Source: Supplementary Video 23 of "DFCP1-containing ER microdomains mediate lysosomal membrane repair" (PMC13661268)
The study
The authors damage lysosomes in cultured human cells, mostly with the compound LLOMe, and test whether the ER-associated, PI3P-binding ATPase DFCP1 takes part in the cell's response. DFCP1 was already known from ER domains called omegasomes, seen during starvation-induced autophagy.

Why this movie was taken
It compares lysosome damage with and without prior autophagy induction. Live human U2OS cells stably express DFCP1 tagged with mNeonGreen (mNG), the only marker shown; it is displayed in inverted greyscale, so darker means more signal. Left panel: LLOMe (250 µM). Right panel: Torin1 (100 nM, an mTORC1 inhibitor that induces bulk autophagy) for 2 h before imaging, then LLOMe. The exact frame of LLOMe addition is not given in the caption. DeltaVision OMX V4 microscope, one image every 20 s; the caption says 30 min, but the printed clock (min:s) runs to at least 45:00. Scale bar 5 µm.

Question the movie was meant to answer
How does the distribution of DFCP1 behave over time in LLOMe, and does Torin1 pre-treatment make a difference?

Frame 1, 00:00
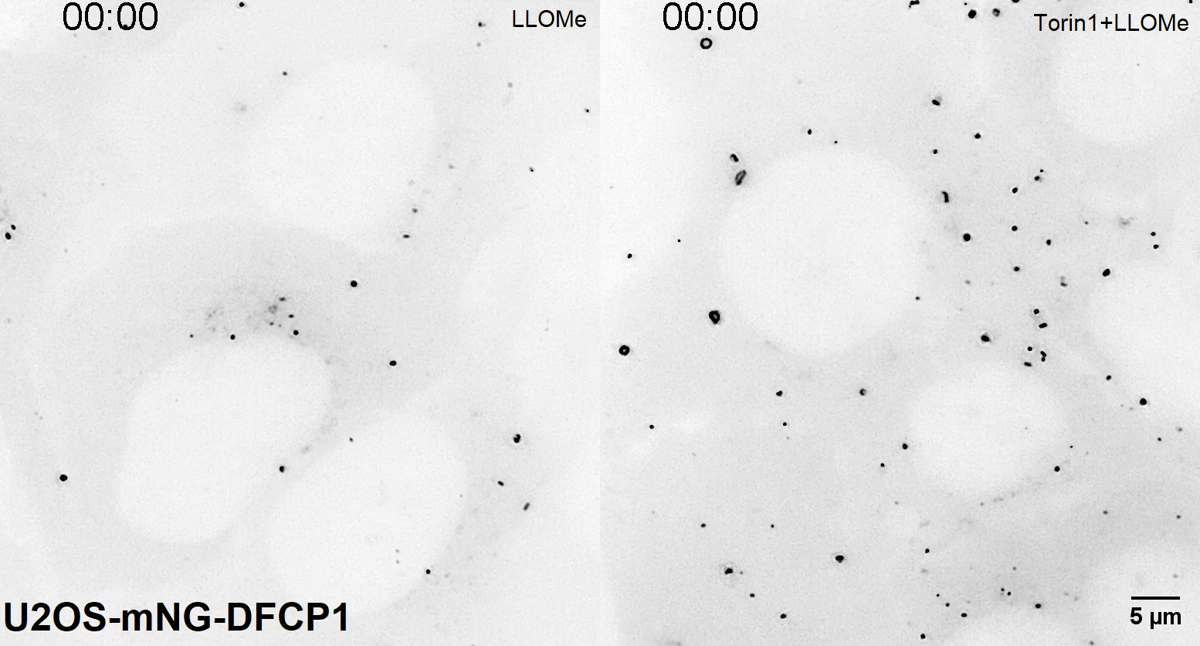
DFCP1 is a largely cytosolic ATPase that gathers on ER membrane where its FYVE domains find PI3P, the lipid made by VPS34. In starved cells, other work shows these sites become omegasomes, ER-linked platforms where autophagosomes form, and DFCP1's ATPase activity helps constrict and release them. LLOMe challenges a different organelle: lysosomal cathepsin C polymerises it into products that permeabilise the lysosome membrane, which cells counter by ESCRT repair, lipid transfer from the ER, or lysophagy. The movie asks whether DFCP1 responds to this damage, and whether responding changes once Torin1 has already engaged it by shutting off mTORC1.

The two populations start differently. Without Torin1, most DFCP1 is diffuse in the cytoplasm and weak in the nuclei, with a few foci per cell and a faint juxtanuclear cluster, possibly Golgi or ER. The Torin1-treated cells already hold many compact foci, some elongated and a few ring-shaped with a pale centre, as expected of omegasomes at different stages. DFCP1 can also coat lipid droplets, so without a second marker some rings could be those. Neither panel shows a distribution clearly attributable to LLOMe, though lysosomes are unlabelled and the moment of addition is unknown.

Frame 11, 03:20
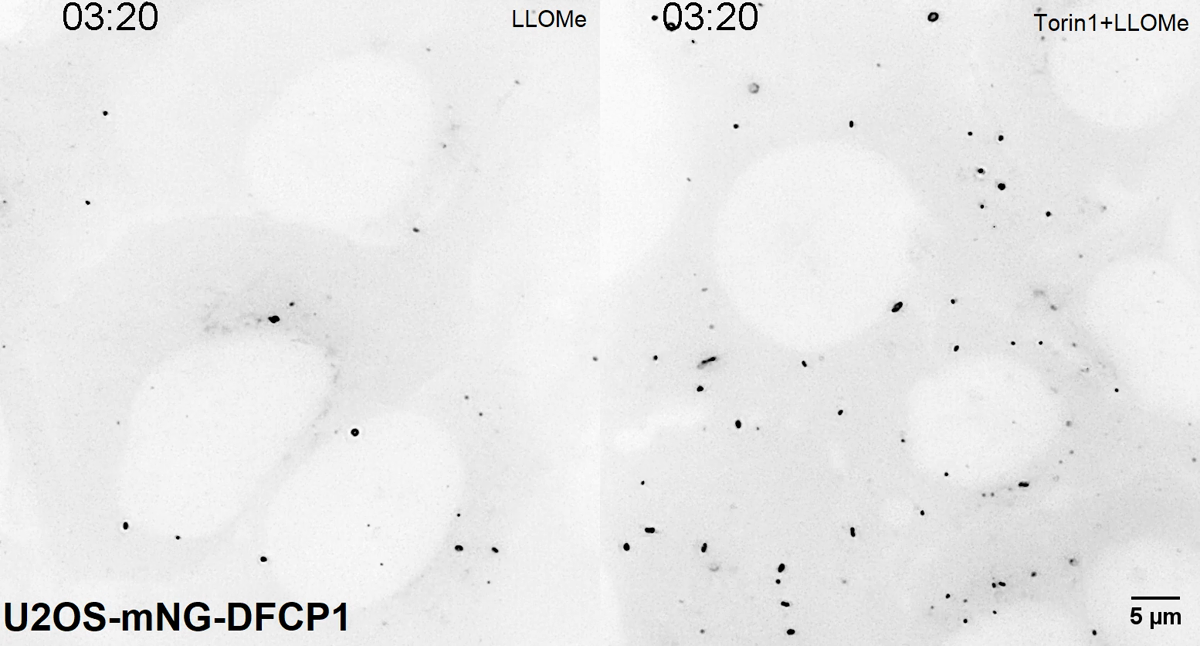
DFCP1 keeps cycling through individual sites in both populations, with no mass recruitment yet: foci remain sparse without Torin1 and numerous with it, over a still mostly diffuse pool. In the Torin1-treated cells, an elongated focus beside the large nucleus opens into a ring within about a minute, then narrows to a dot by 02:00 and is gone by 03:00. Another near the same nucleus widens into a larger ring, about 1.2 µm across, by 02:40, leaving only a short streak nearby at 03:20, while a dot at the nuclear edge grows into an elongated patch.

This dot-to-ring-to-dot course over about three minutes fits omegasomes, where PI3P production probably recruits DFCP1 to ER membrane and constriction ends the site; in starved U2OS cells they last about 330 s on average (PMC10329651). It makes stable lipid droplets a less likely explanation for these rings. Without Torin1, a small focus between two nuclei also opens a pale centre, consistent with basal autophagy. Any lysosomal damage has therefore not visibly redirected DFCP1, although LLOMe may not yet have been added or acted.

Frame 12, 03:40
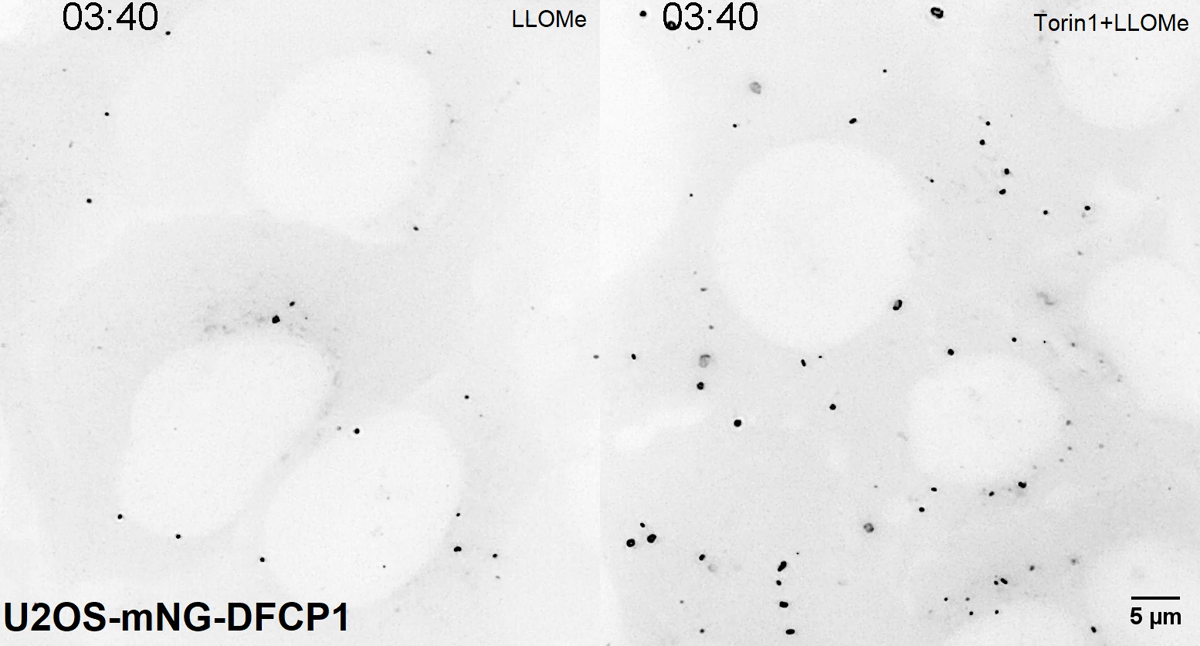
DFCP1 sites are still remodelling one by one, and neither population redistributes DFCP1 in bulk. In the Torin1-treated cells, the streak to one side of the large nucleus is replaced within 20 s by a faint, roughly 1 µm ring with one denser edge. A rod in the neighbouring cytoplasm is gone, and a pale ring now lies less than 2 µm away, possibly the same structure. The focus touching the large nucleus also shows a clearer pale centre.

Changes this fast could mean that ER membrane is opening around a growing autophagosome, or that DFCP1 is leaving. A ring tilting from edge-on to face-on would also go from dense line to faint circle, so the earlier streak may have been the wider ring turned on its side rather than its remnant.

Without Torin1, the ring between the two nuclei is now a compact dot, consistent with constriction, though tilt or focus could mimic this. A lysosomal damage response is still not evident.

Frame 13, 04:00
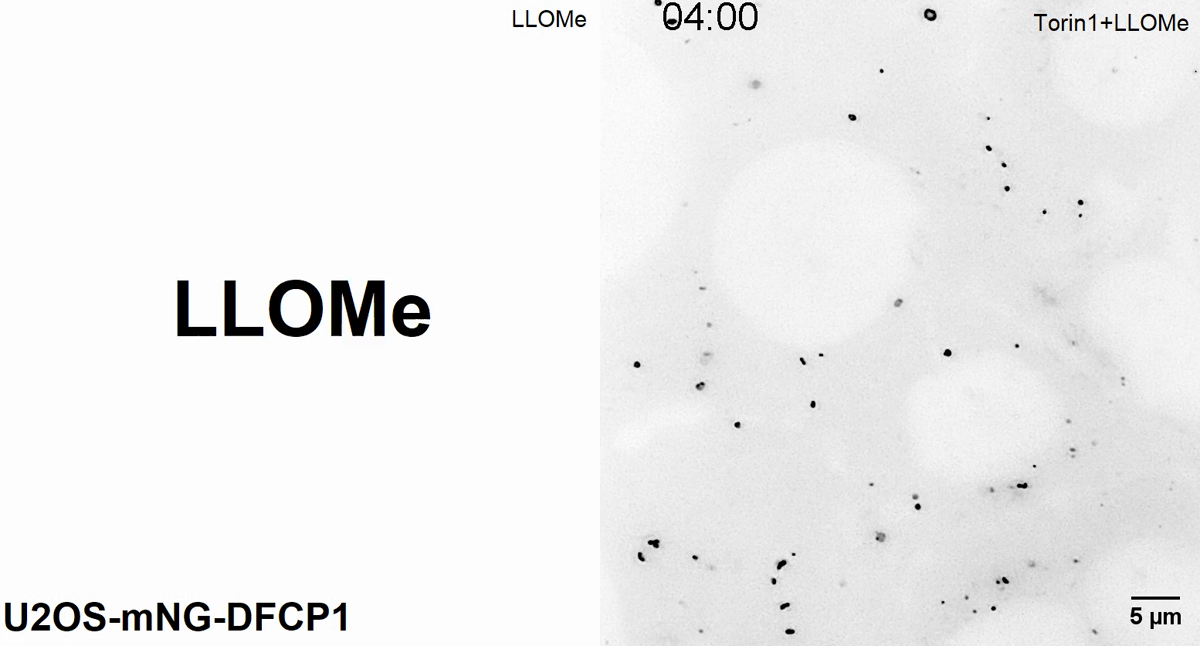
The cells without Torin1 are probably meeting LLOMe now: a title card naming the drug replaces their image, most likely marking its addition, so nothing can be said about their DFCP1 at this moment. This changes the earlier reading: their sparse foci and the small ring between the two nuclei are best taken as undamaged baseline, probably basal autophagy, and not as a weak or delayed damage response.

The Torin1-treated cells have no such card yet, so they may still be showing autophagy alone. Their DFCP1 keeps turning over site by site. The focus touching the large nucleus loses much of its signal within 20 s, as does a faint ring above that nucleus, while a dense site further out in the cytoplasm opens into a clear ring. The fading probably reflects DFCP1 leaving as PI3P is lost or the omegasome finishes, although drift out of focus could contribute. The diffuse pool is unchanged.

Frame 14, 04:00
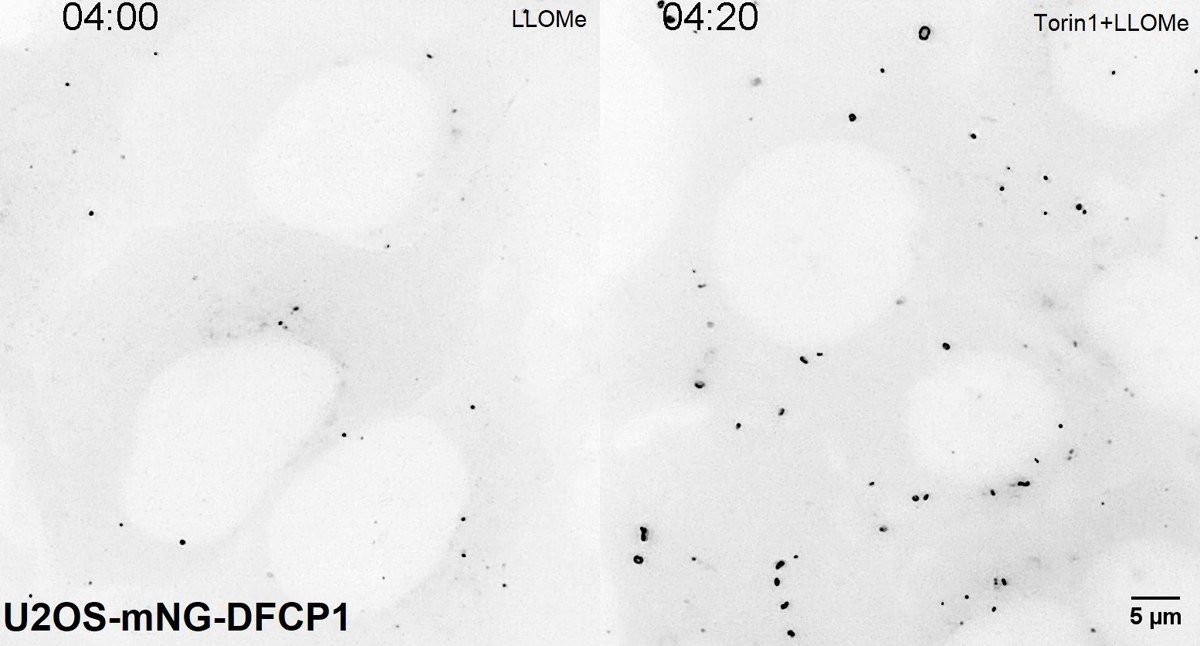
The cells without Torin1 have just received LLOMe, if the card marks its addition, and they keep their baseline DFCP1 pattern: a diffuse cytoplasmic pool, the faint juxtanuclear cluster and a few compact foci, including the dot between the two nuclei. This does not argue against a damage response. LLOMe must first reach lysosomes and be polymerised by cathepsin C, and any PI3P or ER-contact signal that recruits DFCP1 would come after that. This frame is therefore best used as the starting point for the drug response.

The Torin1-treated cells are now one frame ahead, at 04:20, still without a visible sign of addition. Their sites continue to turn over individually: the focus touching the large nucleus fades further, supporting DFCP1 loss there, while a ring far above the smaller nucleus elongates and gains a clearer pale centre. This still looks like Torin1-induced omegasome cycling, with no new DFCP1 population that would suggest lysosome damage.

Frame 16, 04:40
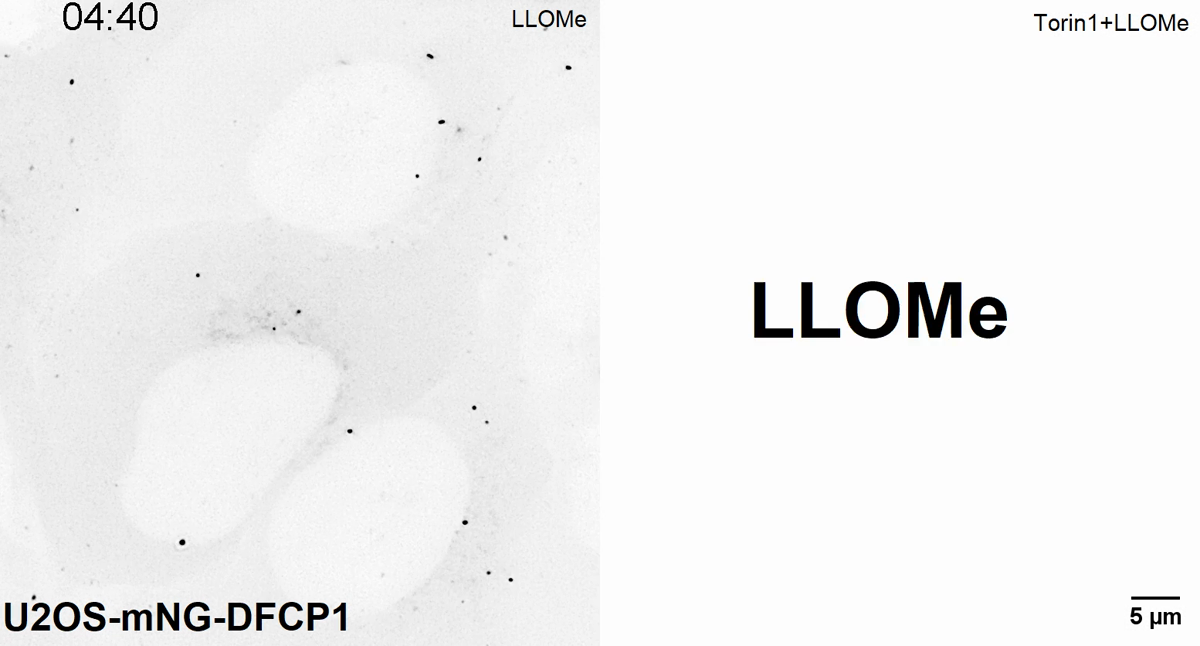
The Torin1-treated cells reach LLOMe addition now, if the card replacing their image marks it as it did for the other cells. All the DFCP1 rings and foci seen there so far are therefore best read as pre-damage autophagy, the baseline for the combined treatment. In the last view before the card, at 04:40, their sites were still cycling: a clear, rounder ring lay near where the elongated one had been, possibly the same structure moved and turned face-on, while the focus above the smaller nucleus shrank.

The LLOMe-only cells, about 40 s past their card, gain a few foci, including an elongated one beside the upper nucleus and a dot near the juxtanuclear cluster, while others disappear. The dot between the two nuclei persists. This gain could be the first recruitment, but similar turnover preceded the drug. The cluster looks slightly more net-like, which focus could explain. DFCP1 remains mostly diffuse, so any damage has not yet triggered bulk recruitment.

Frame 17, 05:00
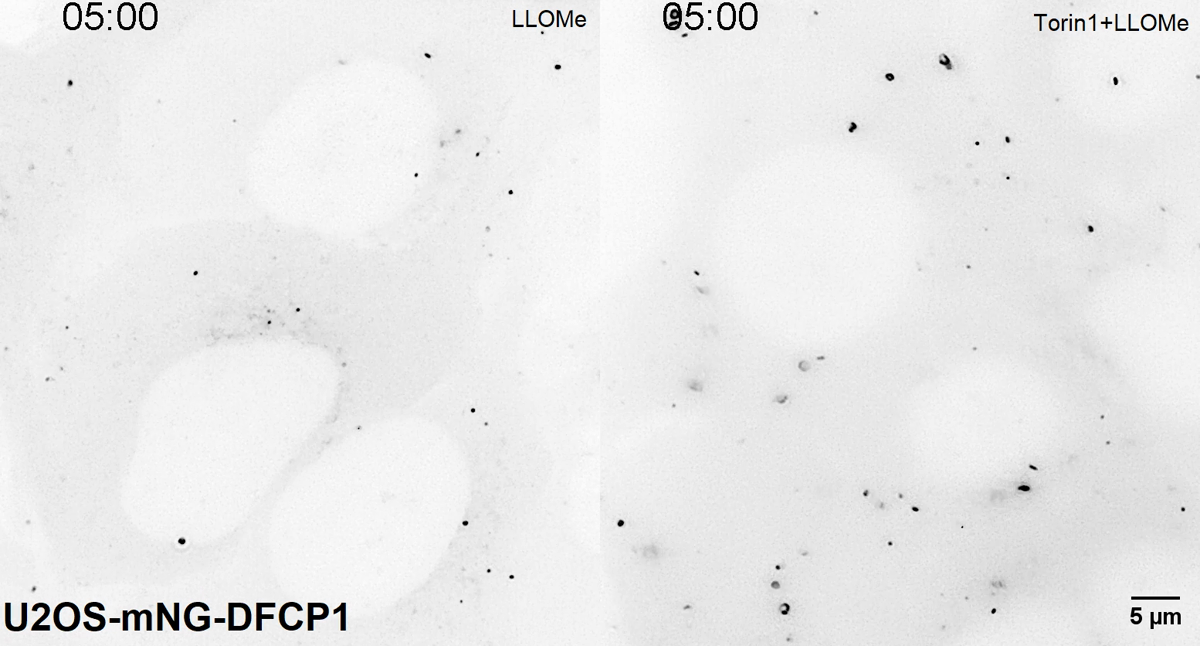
The Torin1-treated cells, now probably just exposed to LLOMe, still hold DFCP1 in separate autophagy-type sites. Dense dots and rods lie below the smaller nucleus, and pale-centred rings sit beneath the large one, with no coat over a new set of organelles. Fewer sites are visible than just before the card, about 28 against 45, and many look soft-edged, so the focal plane probably shifted when drug was added and the drop should not be read as DFCP1 release. Their view at 04:40 is the better starting point for the combined treatment, and individual sites cannot be securely matched across the card.

The LLOMe-only cells, about a minute past their card, are still mainly exchanging compact sites rather than accumulating them. The dot between the two nuclei has faded to a weak speck, and the elongated focus beside the upper nucleus is gone, leaving only faint patches nearby, while a new dot appears further out. Losing that elongated focus within 20 s weakens the idea that it was the first sustained recruitment to damage; basal omegasome turnover or focus drift explains it as well. The diffuse pool keeps the same slow, steady fade it had before the drug, as bleaching would give.

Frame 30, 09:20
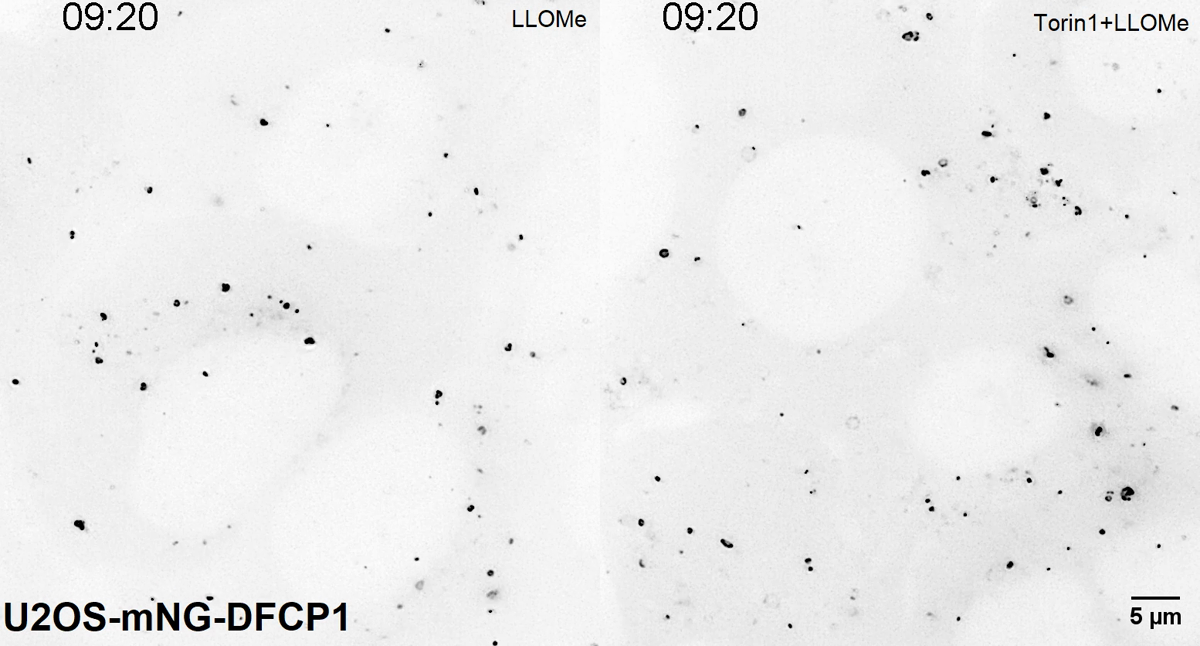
The LLOMe-only cells now begin a sustained DFCP1 response. Foci start to accumulate from about 06:20–07:00, roughly two and a half to three minutes after their card, mainly around the juxtanuclear region, and by 09:20 larger, denser ones form an arc over the lower-left nucleus; resolvable sites have risen about threefold, from 15–18 to nearly 50. The delay suits LLOMe polymerisation followed by PI3P production on or beside damaged lysosomes, which often cluster here. Another movie of the study supports the PI3P step: with the VPS34 inhibitor SAR405, LLOMe brings almost no DFCP1 sites. The diffuse cytoplasmic signal weakens only at its pre-drug rate, so bleaching suffices and depletion of the soluble pool is not shown.

The Torin1-treated cells show a mixed change. Sites beneath the smaller nucleus dwindle, while faint patches gather beside the large nucleus from about 06:00, one minute after the card, and become a cluster with dense foci. A thin, pale ring about 1.3 µm across, near the smaller nucleus, persists from 06:40 to now. It could be an omegasome, which can last several minutes, or membrane around a vesicle; without a lysosome marker the two cannot be separated.

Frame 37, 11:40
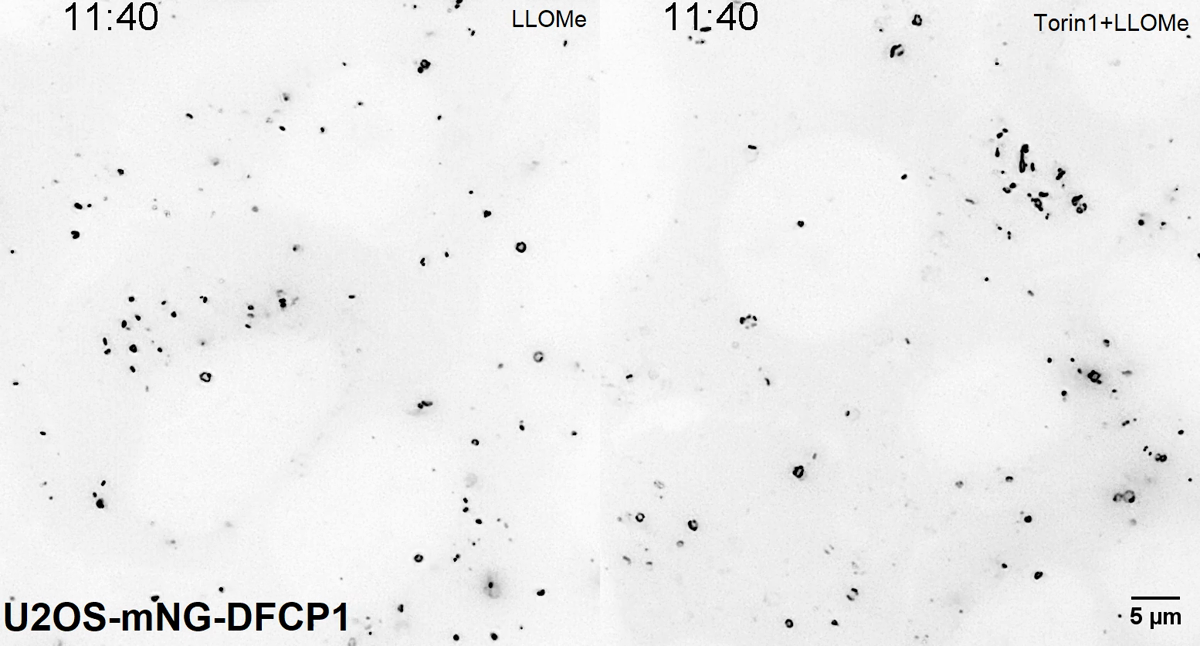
Both populations now build DFCP1 sites faster than they lose them, though single sites still turn over. Allowing for the general fading, the LLOMe-only cells have gone from about 16 resolvable sites before the card to about 75, the Torin1-treated cells from about 43 to 63. In the latter, the cluster beside the large nucleus grows steadily, its small foci becoming dense, elongated or ring-shaped structures packed together. Beside the smaller nucleus, a faint patch condenses and then opens into a thick-walled ring. Prior autophagy induction therefore does not block a new, clustered response.

The pale ring near the smaller nucleus has persisted for five minutes, and from about 10:40 a dense DFCP1 dot sits on its rim and enlarges. DFCP1 is probably assembling on ER membrane pressed against one side of a vesicle. In other movies of the study, DFCP1 patches form in the same way on ER wrapped around a vesicle and on galectin-3-marked, damaged vesicles.

In the LLOMe-only cells, the juxtanuclear arc loses some large foci but gains many smaller ones at one end. A dot at the nuclear edge enlarges by about 10:20, then opens into a ring that lasts to 11:40; other rings appear further out.

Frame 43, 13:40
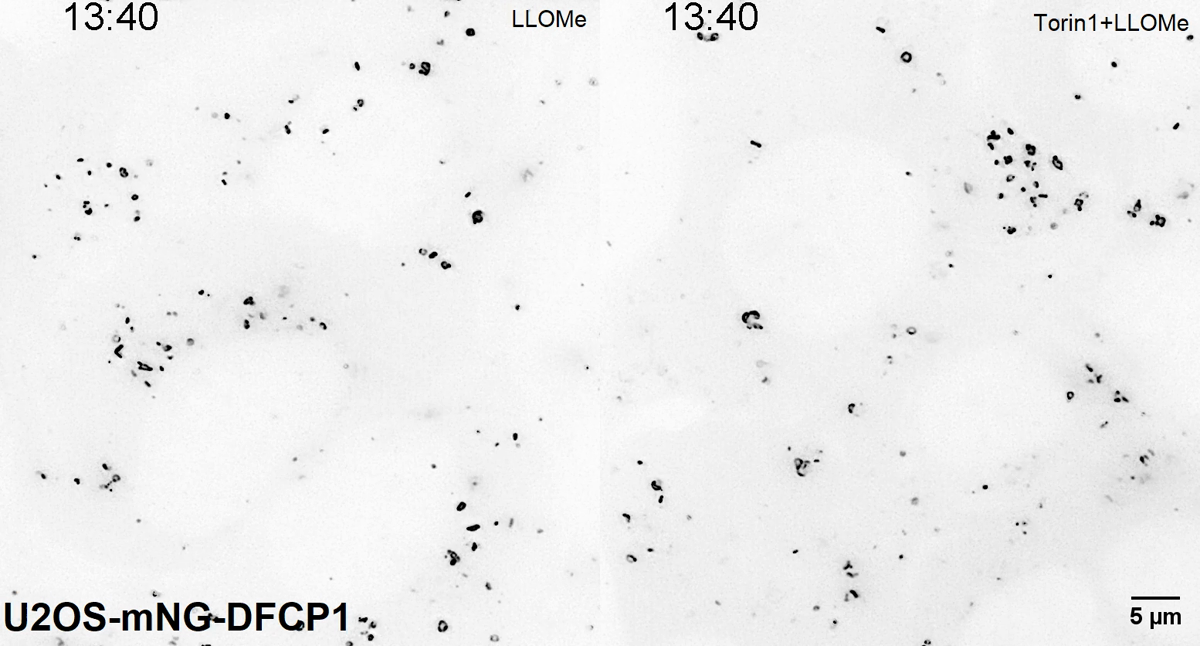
Both populations keep adding DFCP1 to local groups, and the response is spreading to new regions even though individual sites keep changing. In the LLOMe-only cells, a few dots in the cytoplasm at upper left become a loose cluster of about ten foci from about 12:40, and sites near the lower-right nucleus thicken. The ring at the edge of the lower-left nucleus fades by 12:20. The cytoplasm stands out less against the nuclei, but at the steady rate seen before LLOMe, so bleaching explains it.

In the Torin1-treated cells, the dot on the rim of the pale ring lengthens into a rod about 1 µm long by 13:00 and then bends into a cap over that side, with a smaller focus opposite. The focus at the large nucleus's lower edge likewise grows from beads into a thick arc curling around a pale centre. DFCP1-bearing ER therefore appears to spread along the surface of a target rather than form an empty ring, although the target is unlabelled. The long rod in the main cluster resolves into separate dense foci and small rings, and its neighbouring group grows. From about 12:20 the thick-walled ring beside the smaller nucleus breaks into several pieces, perhaps through constriction or overlapping sites separating.

